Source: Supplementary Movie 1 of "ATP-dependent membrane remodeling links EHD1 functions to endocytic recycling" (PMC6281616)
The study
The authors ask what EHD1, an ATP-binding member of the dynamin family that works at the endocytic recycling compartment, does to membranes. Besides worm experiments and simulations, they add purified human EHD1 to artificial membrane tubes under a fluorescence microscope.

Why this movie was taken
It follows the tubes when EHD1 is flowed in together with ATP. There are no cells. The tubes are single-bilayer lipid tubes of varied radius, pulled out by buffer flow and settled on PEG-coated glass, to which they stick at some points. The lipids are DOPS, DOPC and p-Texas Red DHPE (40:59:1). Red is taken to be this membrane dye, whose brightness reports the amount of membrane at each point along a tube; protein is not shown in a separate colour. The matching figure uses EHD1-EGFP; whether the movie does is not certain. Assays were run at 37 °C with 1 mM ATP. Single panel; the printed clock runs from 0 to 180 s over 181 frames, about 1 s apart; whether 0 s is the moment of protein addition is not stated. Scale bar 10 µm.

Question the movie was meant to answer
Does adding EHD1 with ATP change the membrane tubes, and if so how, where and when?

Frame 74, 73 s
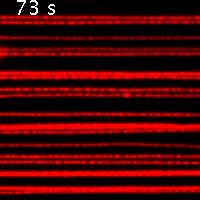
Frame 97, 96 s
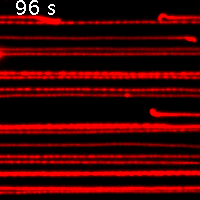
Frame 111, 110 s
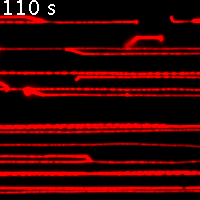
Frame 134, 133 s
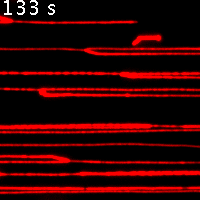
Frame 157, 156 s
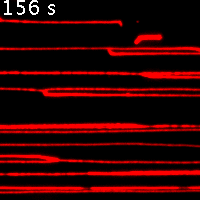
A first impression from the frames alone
Cutting erases the beads along the whole visible severed tube within seconds while the uncut neighbour stays beaded. At 102 s both members of these pairs are beaded in good focus. By 108-113 s the severed member is smooth and thicker over tens of micrometres, while the parallel uncut member about 1 µm away keeps its beads to at least 133 s. Focus and bath are shared, so this is an internal control. If beads were rigid EHD1 scaffolds they should survive the cut and crowd together as the tube shortens. Rapid erasure suggests that beads depend on tension or on membrane area per length, or that the assemblies are easily melted by inflowing lipid. The notes mention smoothing only in passing.

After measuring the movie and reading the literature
Some snapped membrane tubes lose beads faster
After EHD1-beaded membrane tubes snap, two of three cut tubes lose their beads over about 10 to 25 seconds, faster than most matched stretches of their unbroken neighbours, which also slowly smooth out.

EHD1 with ATP turns smooth lipid tubes into rows of bulges and thin gaps, and some tubes snap. The first reader proposed that snapping erases the bulges along the whole tube within seconds while the unbroken neighbour stays beaded.

As worded, this does not hold. Three tubes are cut between frames 105 and 108, each beside an uncut partner. I compared matched stretches. Five seconds after a cut only 5 of 21 cut stretches have lost a third of their bead contrast, and 4 of 21 uncut ones have too. P3l hardly follows: 2 of 7 at 15 s. Uncut tubes smooth as well, 9 of 17 stretches by 25 s; P3u does so at constant brightness. I also withdraw my own earlier statement that bead loss runs in order from the cut end, because distance correlations have mixed signs.

A narrower effect remains. At 15 s, 10 of 17 cut stretches have lost a third of their contrast against 2 of 17 uncut, and the cut stretch is lower in 13 of 17. Eight of the ten lie on P1l and P2l. Stretches on one tube are not independent, so the sample is three tubes, two of which agree. A model that keeps the old beads, adds uniform membrane and clips it cannot explain 7 of 17 stretches, but it can cover the others. The remembered bead pattern is lost faster on P1l and P2l than on uncut P2u and P3u.

The mechanism is untested. Released tension followed by evening out of bulges and gaps is the most likely reading, at about half. Thickening near the end supports it in P1l and P3l. Against it, P3l thickens most yet keeps its weak contrast, and some stretches smooth with no gain in membrane. The membrane dye does not show whether EHD1 stays, crowds or leaves. Fig. 6a shows EGFP bands on cut tubes at 5 min in another field, which argues against general disassembly, and Fig. 6e shows beads 1 s after a cut.

The source suggests loss of tension after the first cut, and Supp. Fig. 4B shows smooth cut tubes beside a beaded one without comment. Theory already ties nanotube beads to tension. What is new is a modest measurement in one movie; none of three other movies opened could test it. Imaging EGFP and membrane together through a cut, unsaturated, would settle it.

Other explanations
1. Ordinary late smoothing (scaffold growth), independent of cutting, with P1l and P2l merely early: seen in uncut tubes, 9 of 17 windows by 25 s; against it, medians 0.59 cut against 0.92 uncut at 15 s. About 15%.
2. EHD1 assemblies come apart after the cut: fits loss at unchanged mean; against it, EGFP is still banded on marked cut tubes at 5 min in Fig. 6a, another field. About 12%.
3. Scaffolds persist but crowd or join below resolution: continuous green beside one cut end fits; no bead shift in P1l or P2l up to frame 113. About 13%.
4. Saturation plus uniform thickening: enough for P3l near its end and for 8 of 17 windows not below the null at 15 s; not enough for 7 of 17. About 10% as the whole cause.

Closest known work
Nearest opened: PMC6281616 (source). Same: tension loss after the first cut suggested, smooth cut tubes visible in Supp. Fig. 4B. Left as new: only the measured contrast against matched uncut stretches in one movie, 2 of 3 tubes.
PMC7018976 (opened, passages): theory that protein, composition and tension together set nanotube beads; no cutting, no EHD1.
PMC5576516 (opened, passages): BAR scaffold friction on lipid flow and force relaxation; tubes are pulled, not beaded by EHD1.
PMC6286342 (opened, one passage): Drp1-GFP scaffold intact or split after fission; a constricting protein.
PMC12778047 (abstract only): scaffolds impede flow that relaxes tension gradients.

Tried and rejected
Ordered spread of bead loss from the cut end: not supported, withdrawn. Saturation as the whole cause: rejected in 7 of 17 windows, not in the rest. Gross focus change: not supported. Bead sliding: zero shift in P1l and P2l to frame 113; later correlations too weak. Off-axis wing intensity: contaminated by neighbours. Row-22 tube: overlapped by another end. Row-114 tube, cut near frame 75: contrast about 23 to 11 at x 170-195, but focus drifted and windows nearer the end are dominated by its passage. P1u window 118-134 at 5 s gave 5.35 and is an overlap artefact.

